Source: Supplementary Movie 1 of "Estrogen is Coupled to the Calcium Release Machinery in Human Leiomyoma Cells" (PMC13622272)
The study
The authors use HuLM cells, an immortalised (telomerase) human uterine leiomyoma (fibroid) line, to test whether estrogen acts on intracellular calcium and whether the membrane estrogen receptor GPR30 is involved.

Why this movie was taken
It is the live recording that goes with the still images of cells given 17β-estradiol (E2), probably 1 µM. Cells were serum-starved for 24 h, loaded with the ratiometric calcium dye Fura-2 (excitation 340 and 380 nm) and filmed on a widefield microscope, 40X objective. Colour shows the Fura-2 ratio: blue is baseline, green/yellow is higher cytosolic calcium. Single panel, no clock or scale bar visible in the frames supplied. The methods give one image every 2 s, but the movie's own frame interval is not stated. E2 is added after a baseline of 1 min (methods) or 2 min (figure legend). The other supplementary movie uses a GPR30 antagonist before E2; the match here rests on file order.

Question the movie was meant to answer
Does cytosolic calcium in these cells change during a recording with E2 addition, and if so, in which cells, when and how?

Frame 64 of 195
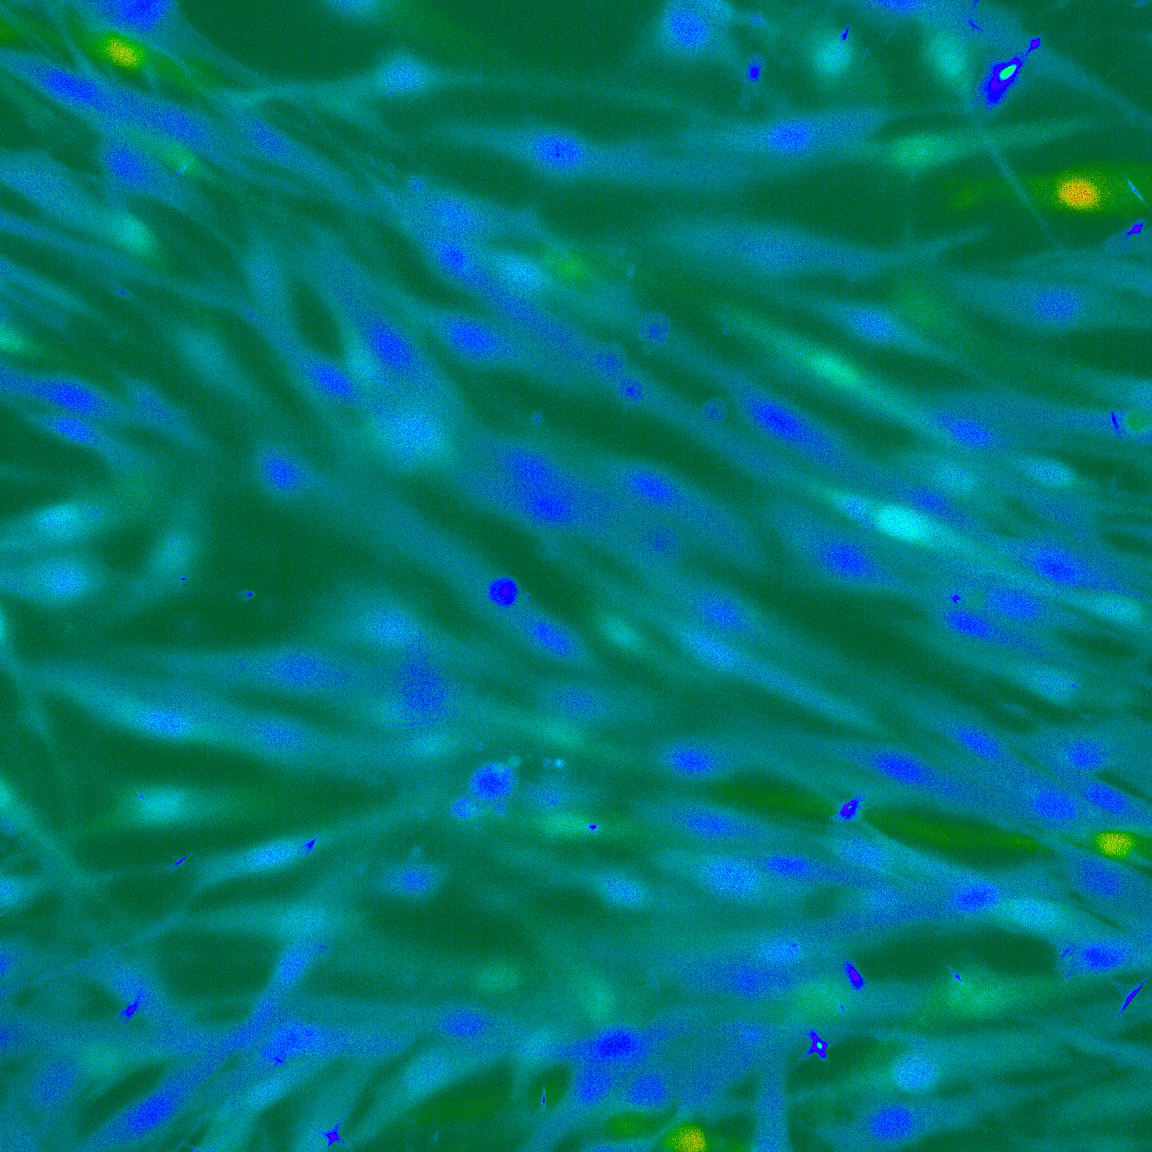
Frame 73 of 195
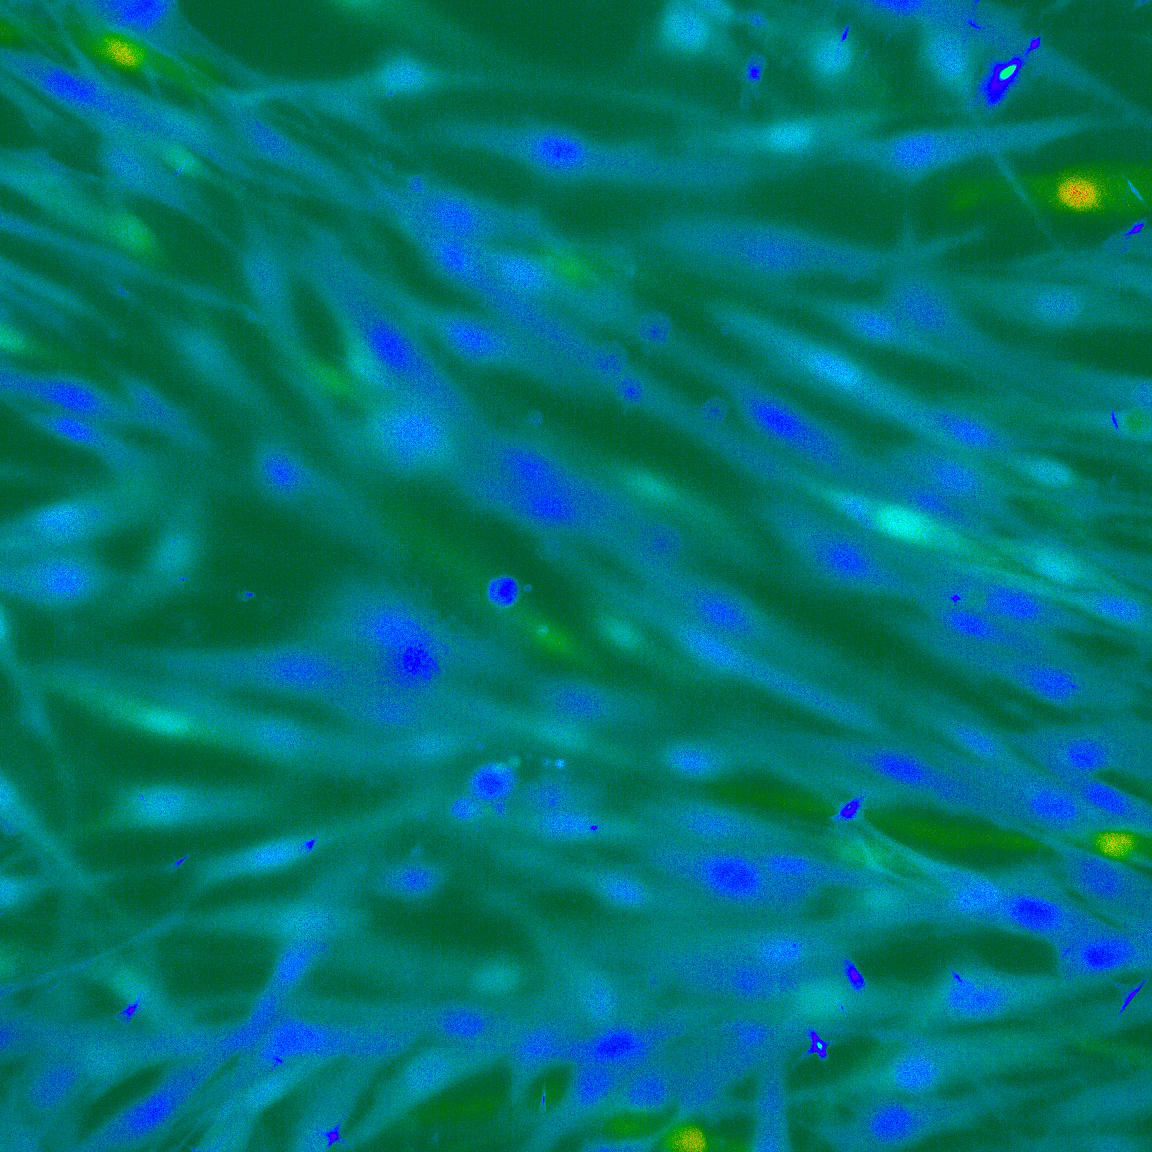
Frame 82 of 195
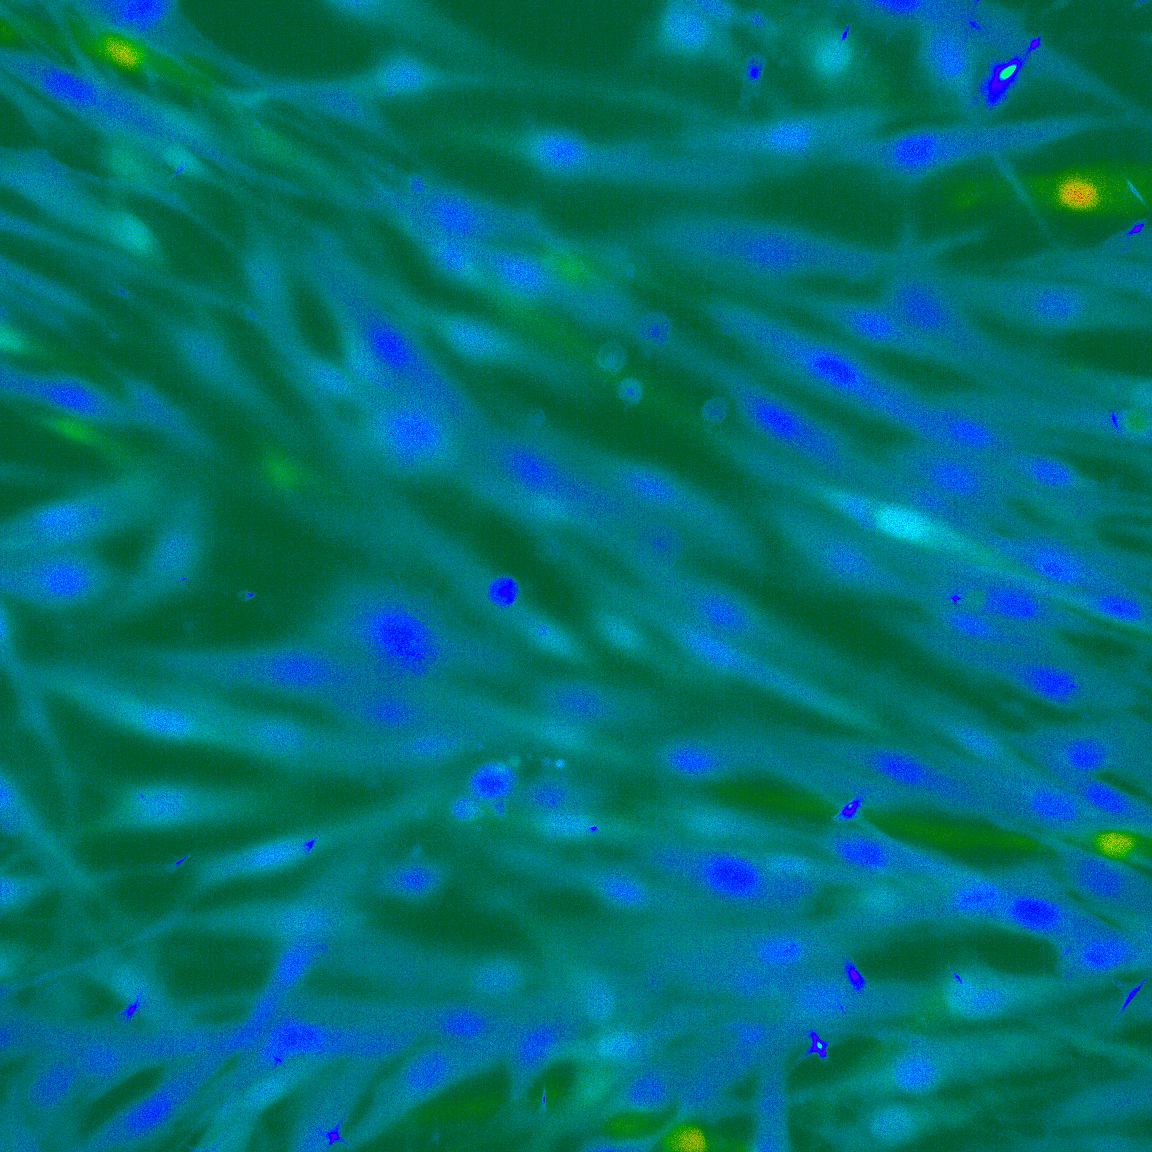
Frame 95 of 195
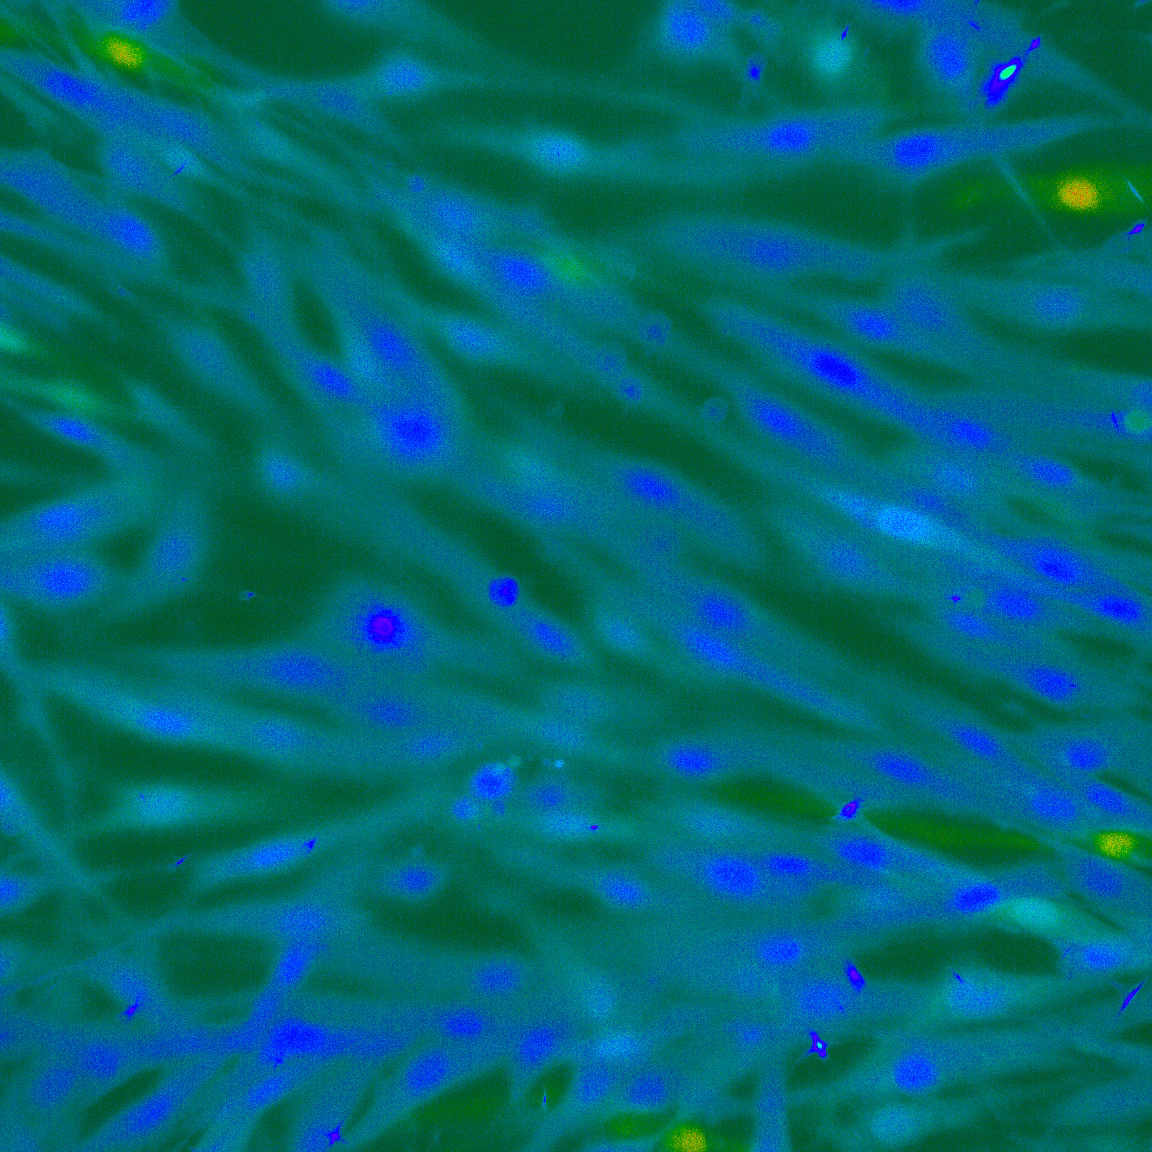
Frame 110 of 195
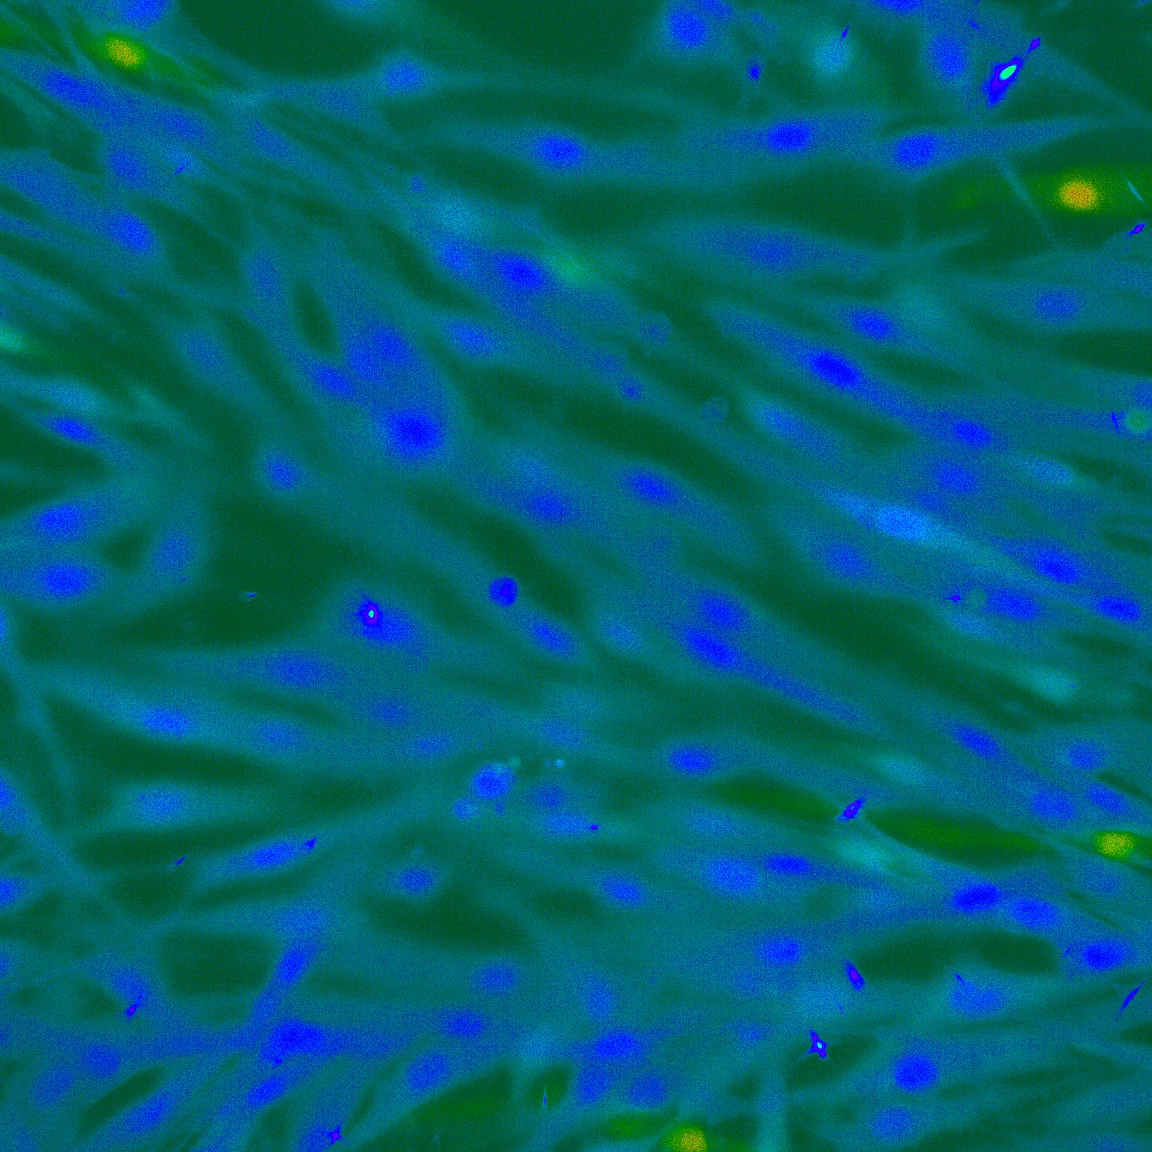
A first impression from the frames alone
The same two separated cells fire in the same order, with a similar short lag, in two episodes. Frames: the left-edge cell is raised at frame 82, and the cell farther in is raised at 82-84. Both positions are raised again around 136-145, the edge cell first (peak by 136) and the inner cell about 140-145. The notes describe both episodes but never identify them as the same cells. Inference: a repeated order between the same two cells is harder to explain by independent firing than one coincidence. It could reflect a long process, a gap-junction path or a local ATP signal. Two slow oscillators with similar intervals (about 54-58 frames) would also appear linked by chance. The edge cell is also raised at frame 56, where no matching inner-cell event is clear, which weakens strict coupling.

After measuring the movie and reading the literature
Two fibroid cells flash twice, same order
In one movie of fibroid cells given estrogen, one cell's calcium flash was followed within a few frames by a flash in the same second cell in two of its three late flashes, but a repeat this good is expected by chance among so many flashing cells, so a link between the two is not shown.

The test that would make this a finding came out against it: across the field, repeated same-order pairs are no commoner than chance. Blocker tests cannot be run, and the second movie, with 3 events, is too quiet to test recurrence.

What is seen is real but small. Fibroid cells given estradiol show one large calcium rise at frame 25 and then scattered single-cell flashes. The edge cell's late half-rises fall at 51.3, 78.4 and 133.5, the inner cell's at 80.5 and 137.5. Both inner flashes follow an edge flash, by 2.1 and 4.0 frames; one of three edge flashes has no follower. Signals are over 50 times local noise, nearby cells stay flat, and the refocus at 117-120 lies between episodes.

Closer looking changes the picture in three ways. A thin process in line with the edge cell runs close to the inner soma, and in episode 2 the rise travels along it. In episode 1, out of focus, it is not seen at the far end. A third cell fires before both cells in both episodes, and its rise reaches a spot beside the inner soma 7.0 and 7.3 frames before the inner half-rise; its soma lead is less constant, 10.5 and 15.5. And the inner soma starts a slow rise before the edge process wave is clear, which speaks against the edge cell as trigger through that process.

Chance is enough. Forty of 99 cells fire at least twice. Seventeen ordered pairs repeat with similar lag, against 10.9 under shifting and 15.5 under jitter. A pair as close and as tight as this one appears in 40-61% of random fields. The test would usually miss a single true pair, so one is not excluded. In favour of local links, single flashes cluster between neighbours within 120 px, 32 pairs against 17 expected, though overlapping cells may add to this.

I put independent firing at 58% and a contact-linked group at 32%. A diffusing messenger fits poorly, since nearer cells stay flat, although the closest one did flash about 13 frames after episode 1.

The source text and legends never consider order between cells; figure images could not be opened. Waves between neighbouring cultured human uterine myocytes under oxytocin are already described, as PMC4503816 reports. Only a leiomyoma example would be new, and it is not established here.

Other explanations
1. Contact-linked group (gap junction or local contact), about 32%, of which the third cell as common driver is the larger part. For: third-cell process tip leads the inner half-rise by 7.0 and 7.3 frames, and the inner foot starts soon after that tip rises. Eight nearby cells stay flat. Single events cluster: within 120 px and 3 frames 32 pairs against 17.3 expected (p 0.001); 60-120 px 26 against 13.4 (p<0.001); overlap and split regions may inflate this, and at 80-160 px it is weaker (36 against 26.1, p 0.027; within 5 frames p 0.16). Against: field-wide repeated order is not above chance; only 92 of 466 leader events are followed by a given near partner within 8 frames; lag 2.1 then 4.0; 1 of 3 edge events unfollowed; inner foot precedes the edge process wave; edge events start in the soma, not where the third cell crosses its process; the third-cell soma leads by 10.5 and 15.5 frames, so only the tip timing is constant; contact not resolved.
2. Diffusing ATP or similar, about 7%. Against: nearer cells flat. Caveat: some may have been unresponsive, and the neighbour 31 px from the edge cell did fire at half-rise 91.3, peak 95, after episode 1 only.
3. Flicker, focus, drift or light spill, about 3%. Against: dark gap between two separate peaks, flat controls.

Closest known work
Nearest opened: PMC4503816 (passages). Human myometrium slices; oxytocin gives asynchronous oscillations in single myocytes; it states that cultured uterine myocytes under oxytocin show oscillations and waves within cells and between neighbours, citing Young and Zhang 2001, and lists Young and Hession 1996 on waves between cultured human myometrial cells (neither original opened). Same: uterine muscle cells, hormone, repeated events, spread between neighbours. It also reports low-amplitude oscillations in control tissue that do not propagate to neighbours, which fits independence. Differs: normal myometrium and oxytocin. Left as new, only if real: a repeated order in one small group of E2-treated leiomyoma cells.
PMC12153901 (opened at passages): review of waves between cells through gap junctions or ATP, smooth muscle and fibroblasts included; same candidate mechanisms, general.
PMC11820133 (abstract only): islet leader regions, stable regionally but not by cell. PMC6169741 and PMC4978975 (abstracts only): waves between vascular smooth muscle cells, evoked.
No leiomyoma study of calcium spread between cells found in 10 searches.

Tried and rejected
Tests needed and outcome: (a) same cells, same order: passed, 2 of 2 inner events. (b) More repeats than chance in the field: failed. (c) Edge process wave arriving before the inner rise: failed on the early foot. (d) Repeat in another movie: not possible. (e) Gap-junction block or apyrase: no such movie.
Of five lag windows, the loosest (15 frames, tolerance 3) gave 11 near pairs against 4.0 with circular shifts (p 0.0025), but p 0.07-0.10 against position permutation and jitter, and the 8-frame, tolerance-3 window gave p 0.058 against circular shifts only; these are for coupling but not robust to the falling event rate. Shared 55-frame clock: intervals range 25-89 frames (10th-90th percentile), 18% in 50-62. Third-cell chain: several distant cells also precede the inner cell in both episodes within 8-16 frames, so no chance level is claimed for it. Automatic regions can split or merge overlapping cells.

